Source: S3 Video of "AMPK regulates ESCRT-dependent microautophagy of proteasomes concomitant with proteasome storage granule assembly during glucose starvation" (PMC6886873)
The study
The authors starve Saccharomyces cerevisiae of glucose or nitrogen and use fluorescence microscopy, immunoblots and electron microscopy to follow where proteasomes go and how they are degraded in different mutants. It was already known that in carbon-starved yeast, proteasomes leave the nucleus and collect in cytoplasmic proteasome storage granules (PSGs).

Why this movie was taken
It is one of three matching movies, each with a different tagged proteasome subunit. Here Rpn2, a subunit of the base of the regulatory particle, carries GFP (green). The cells are atg8Δ pep4Δ prb1Δ: they lack macroautophagy and most or all vacuolar protein breakdown. They were in 0.025% glucose for about 1 day at 30°C. Live confocal time-lapse: left, GFP; middle, bright field; right, the two overlaid. There is no fluorescent marker for the vacuole. 40 frames, 1.27 s scanning time each, 49.47 s in total, played at 4 frames per second. Scale bar 2 µm.

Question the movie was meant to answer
Where is the Rpn2-GFP signal in the cell relative to the vacuole, and does its position or surroundings change over this time?

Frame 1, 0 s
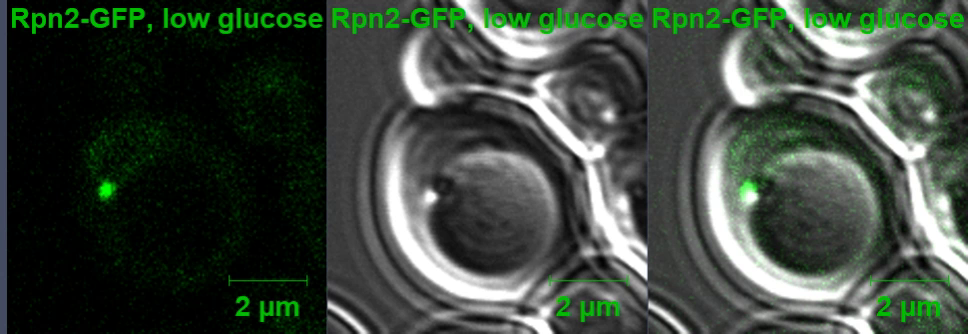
The proteasome is the cell's main machine for destroying ubiquitin-tagged proteins, and Rpn2-GFP reports its regulatory particle, which recognizes and unfolds substrates for the core particle. In growing yeast most proteasomes are nuclear; carbon starvation is known to send them into cytoplasmic storage granules, which can dissolve when glucose returns. Proteasomes can instead be degraded in the vacuole. This strain lacks Atg8, blocking macroautophagy, and Pep4 and Prb1, so anything reaching the vacuole by another route, such as direct uptake by its membrane (microautophagy), should persist rather than be digested. The movie asks whether the Rpn2 signal sits outside, on or inside the vacuole, and whether it stays there.

After a day in low glucose, this cell has concentrated part of its Rpn2, roughly a fifth of the signal in this plane, into one compact focus about 0.4 µm across. More lies in a broad pocket about 2 µm wide, over twice as bright as the thin cytoplasm elsewhere. That size and enrichment suggest the nucleus, pressed against a large, smooth, round body, probably the vacuole, whose interior is nearly free of Rpn2. The focus lies where pocket and vacuole meet, partly overlapping a refractile granule, with a small dark body next to it; neither can be identified here. A storage granule against the vacuole fits, but so does cargo entering its membrane; one optical plane cannot separate them.

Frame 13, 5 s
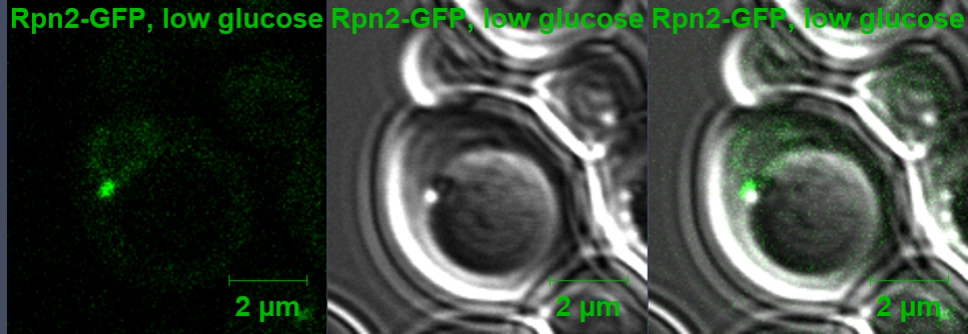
The cell holds its Rpn2 focus in place: over these 5 s it stays compact at the edge of the presumed vacuole, still partly overlapping the refractile granule. Its slight changes in outline and brightness are no larger than scan-to-scan noise.

That stillness argues against the focus floating free in the vacuole. In other protease-deficient yeast, undigested bodies released into the lumen typically jiggle and drift within seconds. The focus is more likely a granule in the cytoplasm or something held at the vacuole membrane. Stillness alone does not prove tethering, because starved yeast cytoplasm is known to become acidic and stiff, which slows large particles (PMC4850707).

A second Rpn2 focus becomes visible at 5 s in a cell at the edge of the field. It was absent at 0 s, and because storage granules are known to build up over far longer times, it more likely moved into the focal plane than assembled. Diffuse Rpn2 persists in the pocket beside the main cell's vacuole, which is probably nucleus, though no marker confirms it. The vacuole interior remains nearly free of Rpn2, with no visible uptake.

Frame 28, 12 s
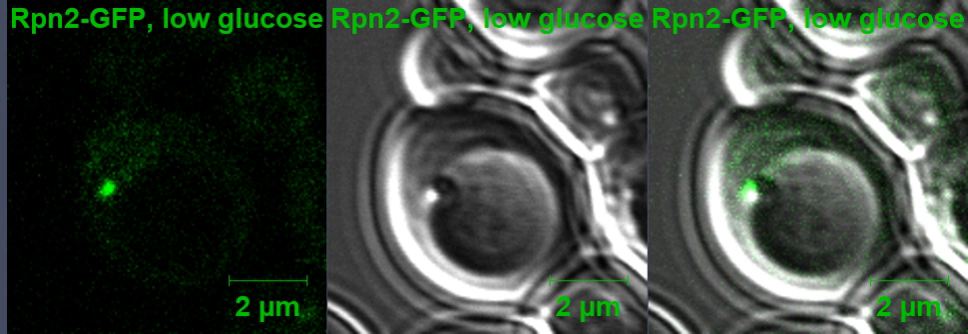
The cell still keeps its Rpn2 focus parked at the edge of the presumed vacuole, now through 12 s, with no drift, splitting or entry into the interior. The refractile granule holds its place alongside it. The small dark body next to them looks rounder and more sharply outlined now, but it also varies between scans. A slight tilt or shift in focal depth could explain that, so I would not call it membrane infolding or uptake.

Two comparisons show that this sampling can catch motion of small bodies. The second Rpn2 focus, in the cell at the edge of the field, stays visible until about 10 s and then fades, as expected if it leaves the focal plane. In another neighbour, small refractile granules shift and blur within seconds. The compartments of these bodies are unknown, so they do not show whether starved cytoplasm is fluid. They do make the main focus's stillness more meaningful, favouring confinement at the vacuole edge, perhaps by a membrane contact or by dense surrounding cytoplasm. Diffuse Rpn2 remains in the pocket beside the vacuole, with no detectable exchange with the focus.

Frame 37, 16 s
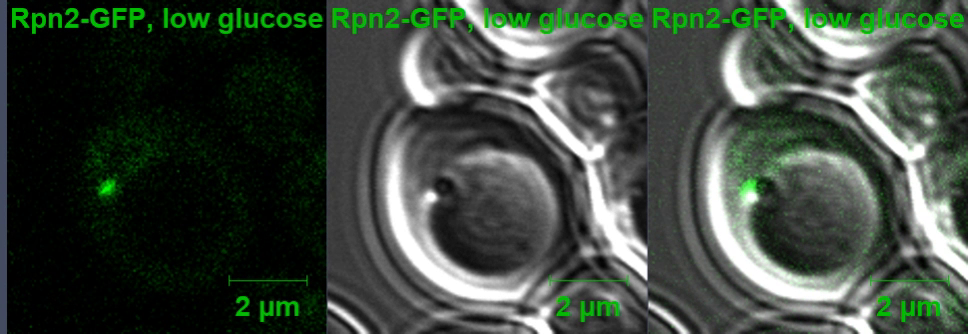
The cell still holds its Rpn2 focus at the edge of the presumed vacuole: through 16 s it neither drifts nor splits, and its small changes in outline stay within scan-to-scan variation. The refractile granule and the small dark body keep their places beside it. The dark body's ringed look sharpens and softens, but the body itself persists in every scan, so it is a stable structure. Bright field cannot tell whether it is a small infolding of the vacuole membrane, a vesicle or a granule.

Inside the vacuole, the faint bright-field texture rearranges from one scan to the next while the vacuole's outline stays fixed. It fluctuates about twice as strongly as the neighbouring pocket, which is of similar brightness, so it is more than scan noise, although the fine concentric ripples are probably optical. Small bodies or dense material moving in a fluid lumen would produce this. If the lumen is fluid, the neighbouring focus is unlikely to be loose within it, which supports confinement in the cytoplasm or at the membrane. The texture carries no matching Rpn2 signal, so the movie shows no proteasomes being delivered. Diffuse Rpn2 still fills the pocket and thinly outlines the vacuole.

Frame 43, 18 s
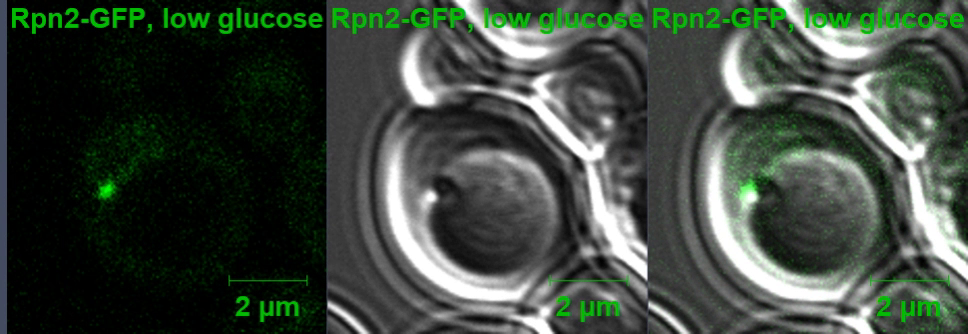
The cell still keeps its Rpn2 focus and the adjoining refractile granule at the edge of the presumed vacuole, with no displacement beyond scan noise over these 2 s.

The small dark body beside them is less steady. Its rounded outline loosens by 18 s, and a faint dark smudge lies on its vacuole-facing side, after a separate dark speck appeared deeper in the vacuole at 17 s. A small body moving in a fluid lumen and passing near the dark one could produce this, but single scans cannot show that the speck and smudge are the same object. Neither carries detectable Rpn2, so they are not evidence of proteasome uptake.

The contrast is informative: material around the focus seems to shift while the focus does not, which continues to favour confinement in the cytoplasm or at the vacuole membrane. Diffuse Rpn2 still stops at the vacuole's border.

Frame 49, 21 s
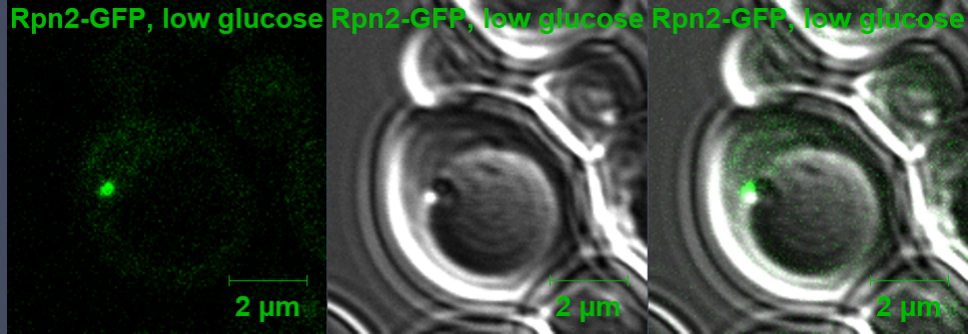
The vacuole probably contains at least one small mobile body. A faint dark streak appears just inside its upper rim at 20 s and is a more distinct, elongated patch by 21 s, about 1 µm from the dark body at the vacuole's edge. Because it recurs in two consecutive scans, noise is a less likely explanation, which modestly strengthens the case for a fluid lumen. Its elongated shape could be motion smeared during the scan, and it may have drifted into the focal plane.

Vacuoles lacking Pep4 and Prb1 are known to retain undigested material, but without Atg8 this is unlikely to be an ordinary autophagic body. Vesicles from microautophagy or polyphosphate are possible guesses. The patch has no detectable Rpn2.

The Rpn2 focus, meanwhile, stays put beside the refractile granule. The dark body regains its rounded outline, so its loosening at 18 s was transient and not a step in uptake.

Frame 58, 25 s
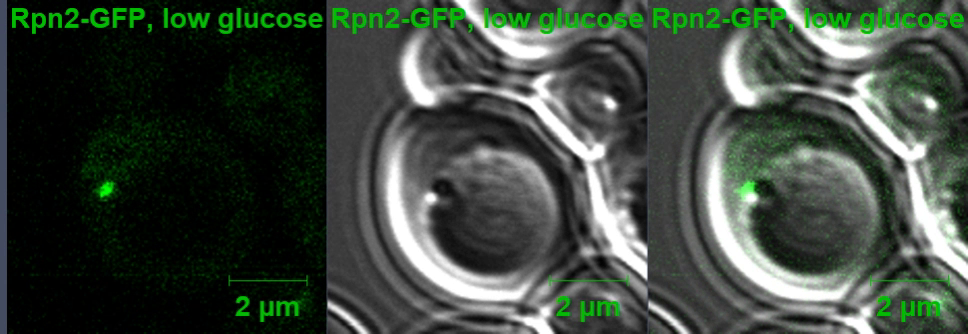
The vacuole's contents keep rearranging while its border and the Rpn2 focus stay put. The dark patch under the upper rim is gone by 22 s, a fainter, broader streak occupies the same area at 23 s, and by 25 s only fine, weak streaks remain. A small body drifting in and out of the focal plane would do this, and so fits a fluid lumen, but no continuous track can be followed. A small bright spot appears on the rim at 22 and 25 s. It could be the same body at another depth, since bright-field contrast can invert with focus, but that is a guess.

In the neighbouring cell, a refractile granule moves about 0.4 µm over these 4 s, mostly in the final step. Over the same period the Rpn2 focus changes only slightly in outline and stays beside its own granule and dark body. That contrast continues to favour confinement at the vacuole's edge, though not a specific tether. No Rpn2 signal follows the moving lumenal material.

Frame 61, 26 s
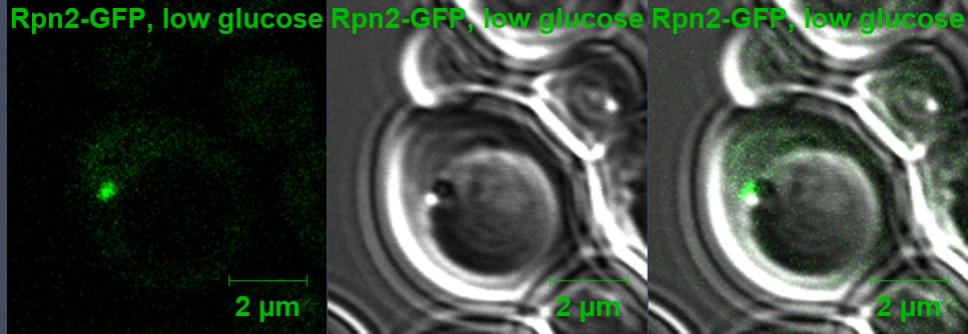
The vacuole's contents rearrange again within a single scan while its border and the Rpn2 focus hold still. The bright spot on the upper rim at 25 s is gone by 26 s, leaving a smooth edge, and a faint dark smudge now lies inside the vacuole, a little under 1 µm from the dark body. One small body leaving the rim could explain both changes, as could two bodies crossing the focal plane. The spot's loss shows that it was not a stable feature of the membrane at this level of focus. Neither the spot nor the smudge has a matching Rpn2 signal.

In a cell on the far side of the shared wall, small refractile granules also fade or shift over this step, while the neighbour's larger granule barely moves after its jump at 25 s. The Rpn2 focus looks slightly rounder, within scan noise, and stays beside its granule. Proteasome position is unchanged, with no sign of uptake.

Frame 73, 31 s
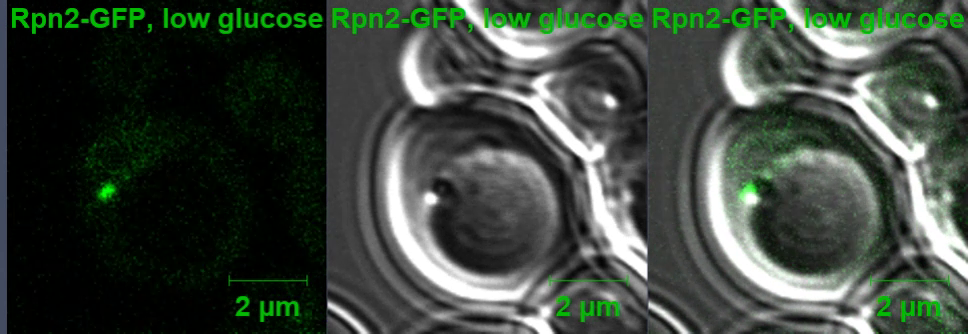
The Rpn2 focus has shifted slightly along the vacuole's edge, and its neighbours have gone with it. By 27–31 s the focus, refractile granule and dark body all lie up to about 0.1 µm from their starting positions, displaced away from the pocket, while the vacuole's upper and lower rims have not moved. A tilt of the cell would move those rims too, so the three probably share a structure or patch of membrane with a little give.

The vacuole's lumen keeps rearranging around them. A short streak appears on the side opposite the focus at 30 s and is gone by 31 s, when the upper rim becomes unevenly bright. Both fit small bodies crossing the focal plane in a fluid lumen, though each is a single-scan event. The faint smudge near the dark body behaves differently, lingering in roughly the same place from 26 to 31 s. Lumenal material may therefore not all be equally mobile; some could be larger, or held near the membrane.

None of these lumenal features has a matching Rpn2 signal. The focus looks slightly elongated at 31 s, within its earlier variation, and does not enter the lumen. Diffuse Rpn2 still stops at the vacuole's border, so the cell shows no proteasome uptake.

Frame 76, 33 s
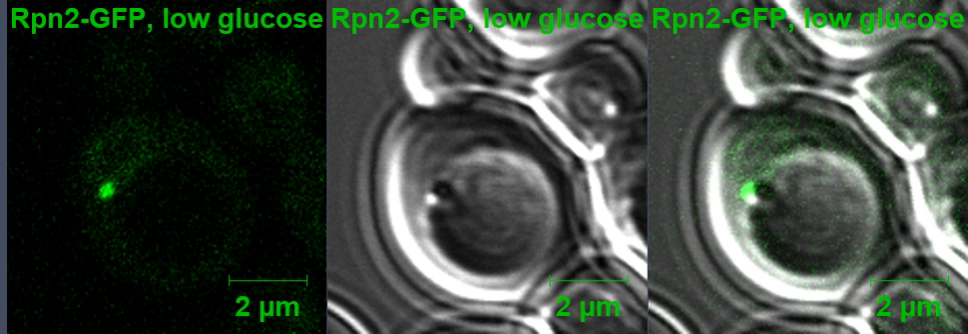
The vacuole's lumen rearranges again while the Rpn2 focus stays at its edge. The uneven brightness along the upper rim at 31 s has smoothed into an even border by 33 s, as expected if small bodies there left the focal plane; it was not a lasting change in the membrane. The faint smudge near the dark body is no longer distinct in its former place. Either it moved or it left focus, which weakens my earlier suggestion that some lumenal material is held near the membrane.

The focus, slightly elongated at 31 s, is compact again in the same position, so that elongation was neither splitting nor the start of uptake. The neighbouring cell's refractile granule shifts by about 0.2 µm over the same interval, a step large enough to notice had the focus made it. Diffuse Rpn2 still fills the pocket outside the vacuole, with no distinct signal inside, so confinement at the vacuole's edge still fits best.

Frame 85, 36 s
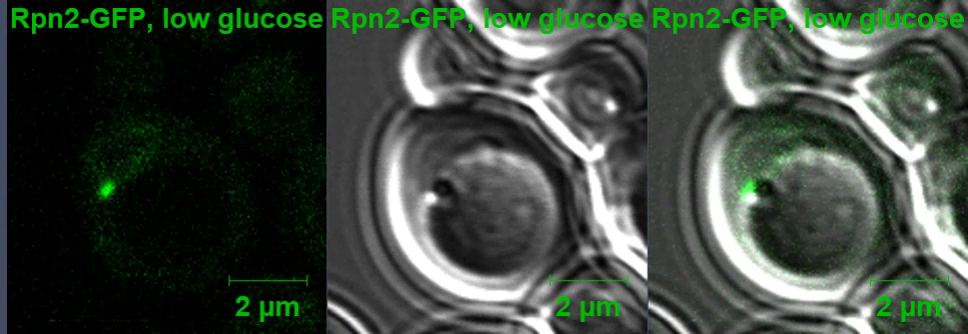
The vacuole's contents keep shifting while the Rpn2 focus stays confined at its edge. By 36 s the upper rim is bright and slightly bumpy again, and a faint pale spot lies in the lumen on the side away from the focus. Small bodies coming into focus would explain both, and the earlier rim irregularities came and went in the same way, so I would not call this membrane remodelling. The faint smudge is back near its old place by the dark body, which again suggests that some lumenal material is held nearby or keeps returning. None of these has a distinct matching Rpn2 signal.

Diffuse Rpn2 in the pocket is weaker in the middle and stronger around it, so the band along the side facing the vacuole is part of the pocket's margin. The same pattern has been present since the first seconds, so it is not a redistribution. If the pocket is the nucleus, enrichment at its envelope or exclusion from the nucleolus could produce the paler centre; both are guesses without a marker. The margin stays outside the vacuole, and the focus keeps its size and its place beside the refractile granule. Uptake is still not seen.

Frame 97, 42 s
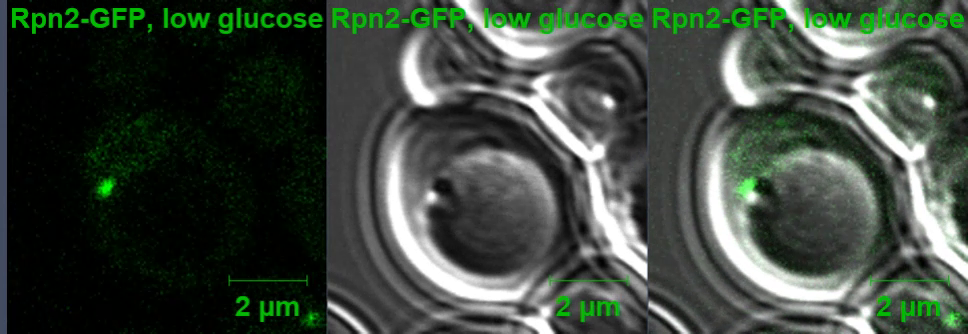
A cell at the edge of the field shows its second Rpn2 focus again: it is out of view at 36 s, and clear at 41 and 42 s. This focus was visible within about 0.2–0.3 µm of the same place at 5–10 s and then faded, so its return is more likely movement through the focal plane than new assembly, which is known to take far longer. Not all Rpn2 foci are therefore still in these starved cells. This one could be loose in a vacuole lumen or mobile in cytoplasm; too little of its cell is visible to tell.

The comparison makes the main cell's focus look specifically confined. It has come back to about its starting position along the vacuole's edge, again with the refractile granule and dark body, and changes only slightly in outline. Its vacuole's pale spot is gone by 38 s and weaker spots come and go afterward, without matching Rpn2. The pocket keeps its diffuse Rpn2, with no lasting redistribution toward or away from the focus.

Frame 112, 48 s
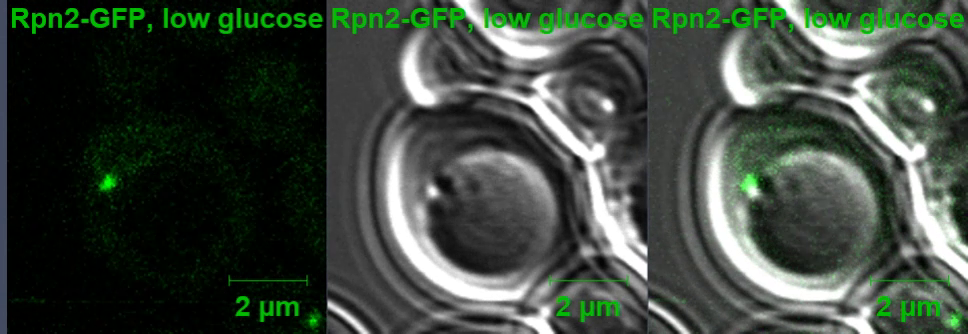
The cell still confines its Rpn2 focus to the vacuole's edge, though by 48 s the focus has crept about 0.12 µm along it, toward the pocket. The refractile granule and the dark body shift by the same amount in the same direction, while the vacuole's rims move much less. The step is several times scan noise, and a tilt should have moved the rims as well. With the joint shift the other way at 27–31 s, it suggests that the three share a surrounding structure or membrane site with slight give.

In the lumen, a faint dark smudge lies near the dark body at 46 s and more clearly at 48 s, without matching Rpn2, as expected if undigested material lies or moves there. Streaks of signal across the lumen at about 43 s also extend outside the cells, so they are noise, not proteasome entry.

The second focus, near the field's edge, stays visible from 42 s but wanders by roughly 0.1–0.2 µm between scans, more than the main focus does. It is therefore mobile over short distances, not simply parked. Over 48 s, the main focus has remained peripheral, with no uptake seen.

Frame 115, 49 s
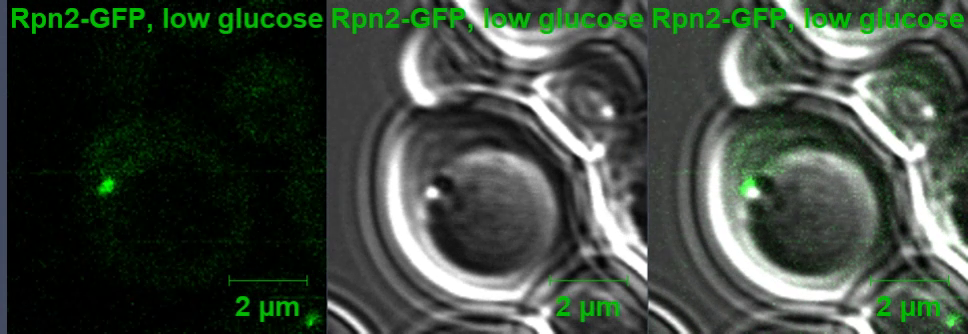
The cell ends the movie with its Rpn2 focus still confined to the edge of the presumed vacuole. In this last scan the focus steps back by about 0.07 µm, and the refractile granule and dark body step the same way by 0.03–0.04 µm, a difference no larger than measurement noise. Across the whole movie the three travel together within a range of about 0.2 µm along the vacuole's edge. That supports a shared structure or membrane site; the dark body, which sits just inside the vacuole's outline, could be a small membrane infolding.

The lumen is more active. The dark smudge clear at 48 s has faded, and darker material now lies nearer the granule. One small body drifting in a fluid lumen could explain this, but so could two crossing the focal plane. Neither carries distinct Rpn2.

Across 49 s, diffuse Rpn2 stays largely outside the vacuole and the focus never enters the lumen. A storage granule on the cytoplasmic side of the vacuole, perhaps held at or in a pocket of its membrane, fits best. Without a membrane marker, attachment remains unproven, and slower uptake over minutes or hours is not excluded.

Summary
After about a day in low glucose, the cell has gathered roughly a fifth of its in-plane Rpn2, and probably the proteasome regulatory particles that carry it, into one focus about 0.4 µm across at the edge of the presumed vacuole. This placement fits a cytoplasmic storage granule, which in other work can release proteasomes when glucose returns. More Rpn2 stays diffuse in a pocket beside the vacuole, probably the nucleus, and thinly around the vacuole.

From 0 to 49 s the focus stays beside a refractile granule and a dark body. The three shift together along the vacuole's edge, about 0.1 µm one way by 27–31 s and to about 0.14 µm the other way by 48 s, while the vacuole's rims hold nearly still. Meanwhile, faint material in the vacuole rearranges within seconds throughout, suggesting a fluid lumen. It carries no distinct Rpn2. A second focus at the field's edge is visible at 5–10 s, fades, and returns from 41 s, more likely by crossing the focal plane than by assembling. No uptake, splitting or dissolution is seen in the main cell.

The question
Partly answered. The main Rpn2 focus lies at the vacuole's edge, apparently on its cytoplasmic side where the pocket meets the vacuole, and diffuse Rpn2 is mostly outside. Its surroundings stay essentially the same and its position changes by about 0.2 µm at most: compare 0, 16, 28, 36 and 48 s. The shifting lumen beside a focus that moves only with its two neighbours argues against the focus floating freely inside.

The movie cannot separate a granule pressed against the vacuole from one bound to its membrane or sitting in a membrane pocket. The captions of the matching Pre10 and Rpn5 movies describe storage granules associated with vacuolar membrane invagination; the dark body is a candidate for one here, but bright field alone does not show it. There is no vacuole marker, only one optical plane, and one clearly visible cell. Uptake slower than 49 s, or events in other cells, are not excluded.

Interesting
1. The focus, refractile granule and dark body move as a unit, and the foci in the matching Pre10 and Rpn5 movies also overlap a refractile granule that moves with them. They could share a vacuole contact site or infolding, and the granule might be a lipid droplet. The co-movement is clear, but its meaning is a guess. Test with vacuole-membrane and lipid dyes in 3D across many cells, comparing the contacts with chance.

2. The vacuole contains mobile material despite Atg8 loss. Undigested microautophagic vesicles or polyphosphate are possible; other work finds proteasome-bearing vesicles inside vacuoles of pep4Δ prb1Δ cells after four days in low glucose (PMC12096180). I am fairly sure of movement, but not of identity. One smudge keeps recurring near the dark body, so some material may be held. Test with faster imaging, electron microscopy, polyphosphate staining and ESCRT mutants.

3. The diffuse Rpn2 pocket is about 2 µm wide, over twice as bright as the thin cytoplasm, and paler in the middle. It is probably the nucleus, holding a pool that is not stored, with the focus at its junction with the vacuole. The nucleus–vacuole contact is known to enlarge in low glucose (PMC12669968). The compartment is unproven, and acidity could dim GFP in the lumen. Test with nuclear and nucleolar markers, photobleaching of the pocket to measure exchange with the focus, and an acid-tolerant tag.

